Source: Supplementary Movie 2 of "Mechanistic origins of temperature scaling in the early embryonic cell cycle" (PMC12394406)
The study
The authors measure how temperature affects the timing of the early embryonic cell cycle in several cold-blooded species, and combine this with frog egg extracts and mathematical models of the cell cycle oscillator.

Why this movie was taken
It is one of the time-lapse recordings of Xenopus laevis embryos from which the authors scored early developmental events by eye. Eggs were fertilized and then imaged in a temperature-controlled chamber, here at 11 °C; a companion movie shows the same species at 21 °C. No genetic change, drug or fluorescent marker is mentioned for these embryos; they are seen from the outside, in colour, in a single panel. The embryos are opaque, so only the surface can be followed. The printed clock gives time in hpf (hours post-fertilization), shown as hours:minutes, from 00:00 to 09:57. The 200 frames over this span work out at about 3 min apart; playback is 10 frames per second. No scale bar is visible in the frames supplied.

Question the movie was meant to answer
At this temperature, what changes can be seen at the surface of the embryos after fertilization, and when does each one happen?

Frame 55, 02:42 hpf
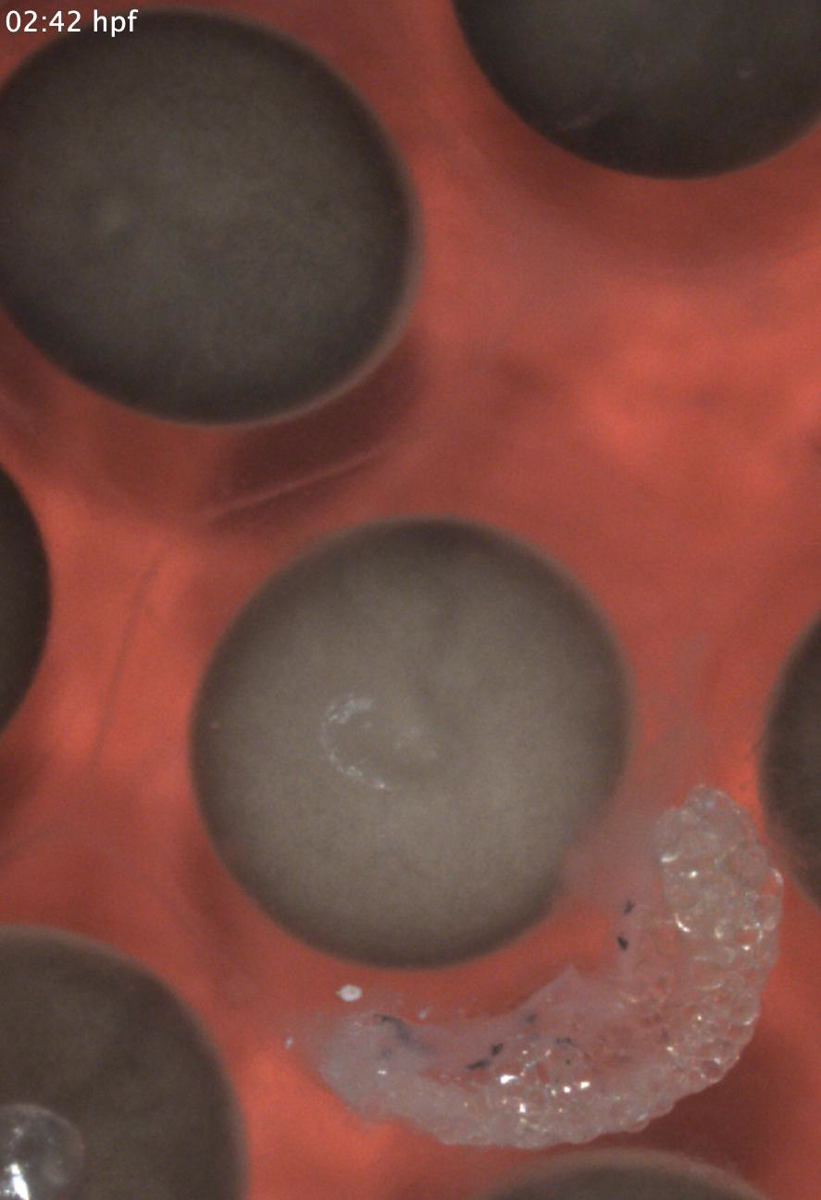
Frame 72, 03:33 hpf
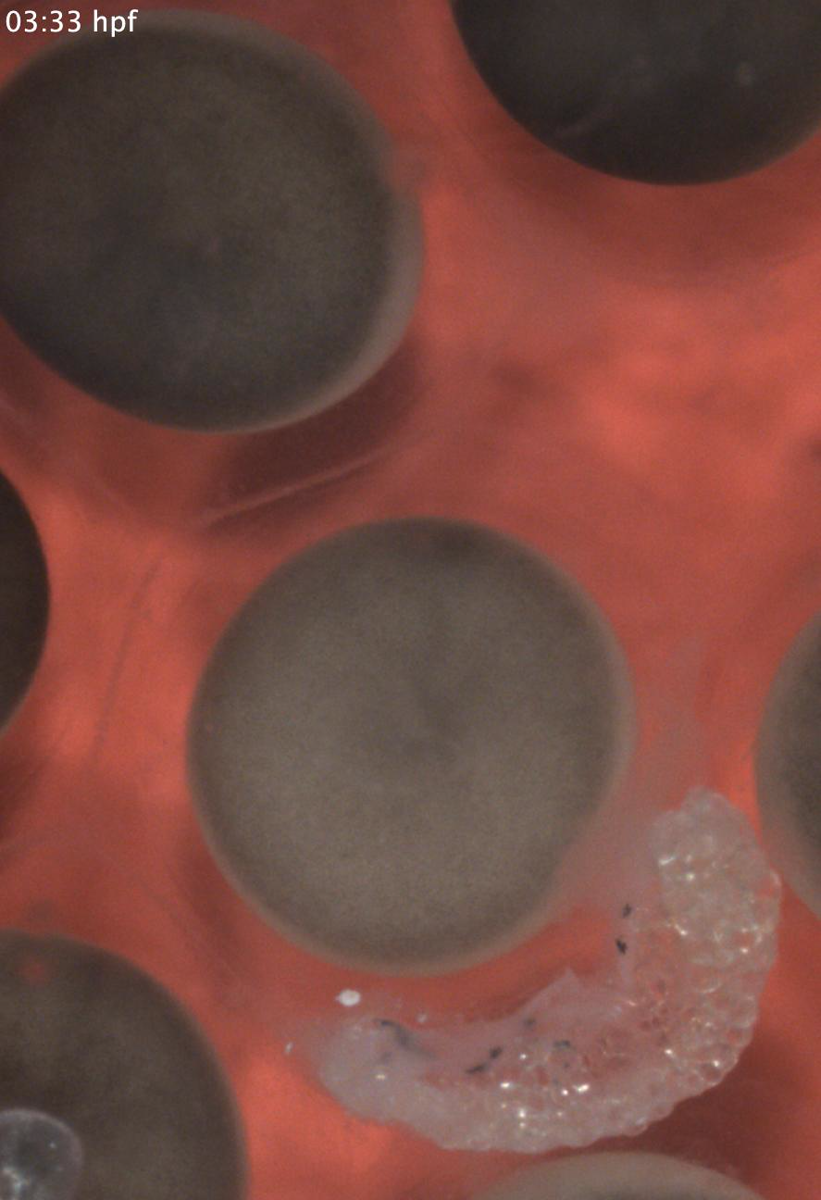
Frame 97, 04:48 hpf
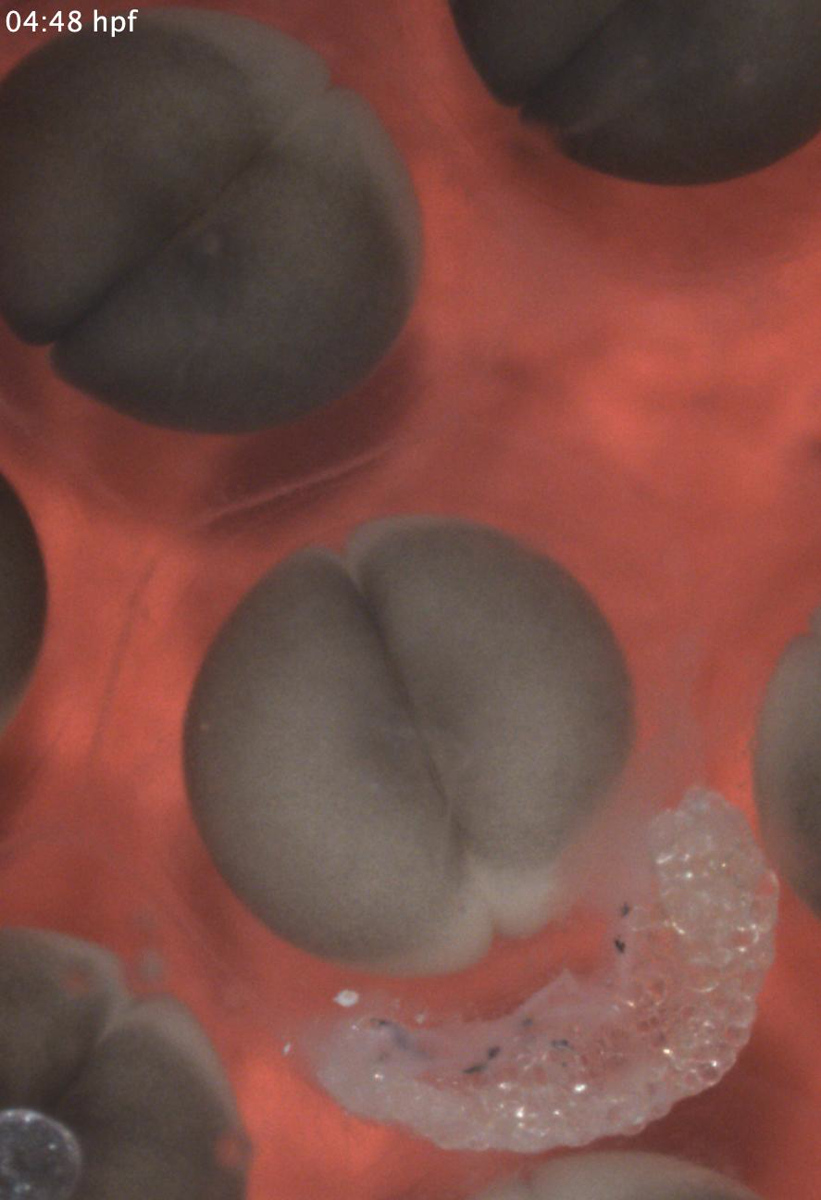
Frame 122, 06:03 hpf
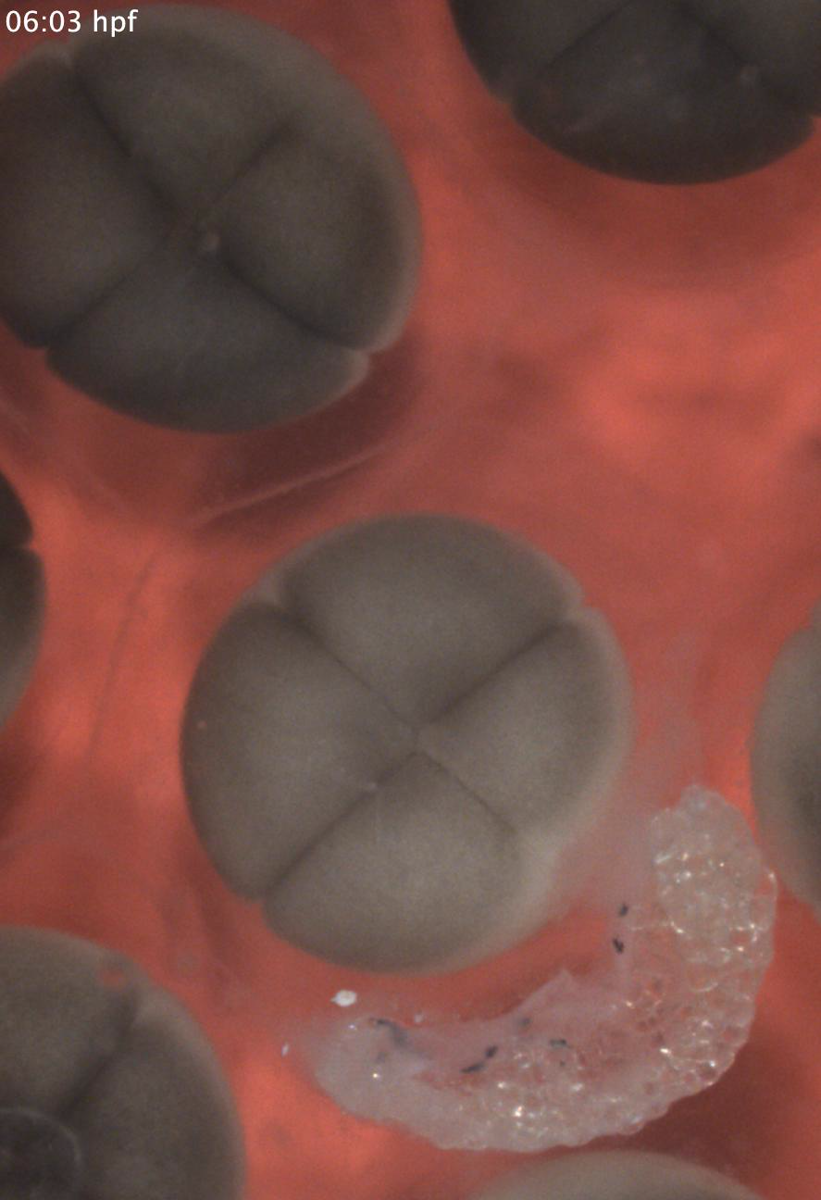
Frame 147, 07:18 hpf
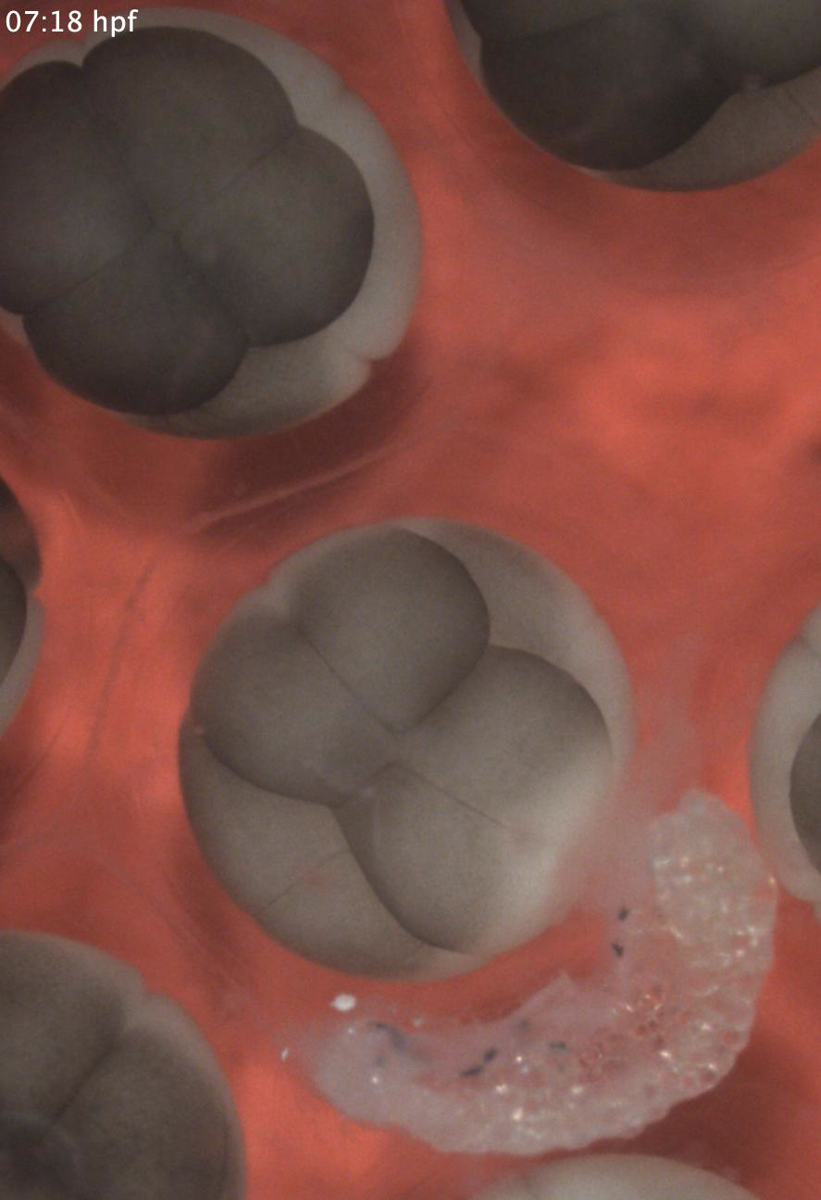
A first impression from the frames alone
Two-cell embryo swings about 40–45° and then holds still after second cleavage. The first furrow is nearly upright across the central embryo at 04:15 and clearly diagonal by 05:24, with both ends and their pale wedges turning counterclockwise in the image (viewed from the animal side). From 05:39 its orientation is almost fixed. The upper-left embryo's furrow shifts only about 5° by my estimate, in the same sense. A drift of the dish would turn all embryos equally, so this one is turning within its coats. Known work describes intrinsic chirality in the Xenopus egg cortex, so a torque linked to cytokinesis is possible; a push from the adjacent tissue or relaxation against the coats could also do it. The stop near second cleavage is unexplained.

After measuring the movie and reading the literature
Two-cell frog embryo turns inside its coat
One of ten frog embryos measured turned about 46° between its first and second divisions while its outline stayed still, towards lying lengthwise in its slightly oval outline; the cause is untested, though worm and mouse embryos are known to turn this way.

First, what is missing: nobody squeezed these embryos or blocked division, so no cause is tested here. The one available test of the coat-shape idea is split. Of two embryos that appear badly misaligned, one turned and one did not.

What is seen is solid. The central embryo hardly moves before cleavage. As the first furrow appears it begins to turn counterclockwise, keeps about 0.5° per minute, and stops at about 46°, close to second cleavage. The furrow notch, traced separately, agrees. The region near the pole and the region near the rim turn together. Dish and debris stay still, and no frames repeat. Small later turns occur near third cleavage. A swing this large is in 1 of 10 embryos: 1 of 4 here and 0 of 6 at 21 °C.

A handed twist of the egg cortex is not supported: across the ten, small turns go both ways.

The shape of the coat offers a simpler account. The central outline is oval by 4-5%, and its long axis stays at 60-68° while the contents turn. Something outside probably sets that shape. A two-cell embryo should fit best with its furrow across the oval. This one began about 63° off, turned the short way, and ended about 20° off. The upper-left embryo also turned the predicted way. Of five warm embryos with a definable axis, four had furrows within 9° of the predicted position and moved little.

Against this: the fifth, cut by the frame edge, looks 59° off yet did not turn. The upper-left embryo stopped long before second cleavage, still misaligned, so a stop caused by the second furrow is doubtful. Two warm embryos turned about 10° before any furrow, so some turning needs no division. Debris does not carry the embryo round, but may flatten its coat. I put the coat-shape account at about one half.

The source paper's Fig. 1A shows what appears to be this embryo, upright at 255 min and diagonal at 339 min, without comment.

The kind of event is known. In worm embryos and squeezed mouse zygotes, the division ring presses on the shell and turns the embryo until it divides along the long axis; two of ten mouse embryos kept turning slowly at the two-cell stage. What is left is one frog example in a faint oval, turning for most of the interval between cleavages. Squeezing embryos at known angles to the furrow would decide it.

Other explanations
Undirected turning of a loosely held embryo, including settling (about 0.2). For: A and E turned about 10° before cleavage; small turns of both signs elsewhere. Against: the central embryo's tight start at furrowing and steady rate; gravity gives little torque about the viewing axis. | Push, drag or sticking by the debris (about 0.12). For: it lies beside the only embryo seen to swing far and may flatten its coat. Against: debris moves no more than 2 px while the rim travels about 180 px (a check plus arithmetic); no motion before the furrow. As shaper of the coat it fits the leading explanation. | Chiral cortical torque (about 0.1). For: central and upper-left both go counterclockwise; nearly rigid turn between two furrows. Against: signs over 10 embryos are mixed, 4 counterclockwise (A only +1.5°), 4 clockwise, 2 zero, most too small to judge; the vegetal half, which could counter-turn, is unseen. | Dish drift, splice or focus artefact (under 0.02): checks. | Unknown: remainder, about 0.06.

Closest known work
Nearest: PMC11194556 (opened, passages): in C. elegans two-cell embryos and mildly squeezed mouse zygotes, cytokinetic-ring forces against the shell turn the whole embryo until division lies along the long axis; in 2 of 10 mouse embryos a slower turn continued at the two-cell stage, put down to space constraints. Same: onset at furrowing, whole-body turn, direction, fixed shell. Left as new: one frog example, a very faint oval, about 90 min of turning, and a stop near second cleavage. The mechanism is not new and is not tested here. PMC4690382 (opened): tight vitelline confinement keeps the X. laevis first-division outline almost unchanged; no rotation passage returned. PMC9639825 (opened): cites cleavage-stage chirality proposals in Xenopus; no such turn in passages seen. PMC5104503 and PMC4269833 not opened (search result).

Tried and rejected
First segmentation run on movie 1 returned nothing and was redone at lower resolution. The colour threshold that merged the central embryo with debris was avoided by excluding the debris sector. Automatic notch tracing fails before frame 90 and after 114; those values are not used. X. tropicalis movie 4 was rejected as a replicate because of repeated frames. Optical flow reads the known 46° as 38°, so neighbour values are approximate. Consistent handedness was tested and not found. An earlier count of five of six aligned embryos at 21 °C was cut to four of five because embryo E has no usable axis. Coat axes of lower-left and top-right were not fitted. Literature search covers openly licensed papers; older print work on frog eggs was not reachable.

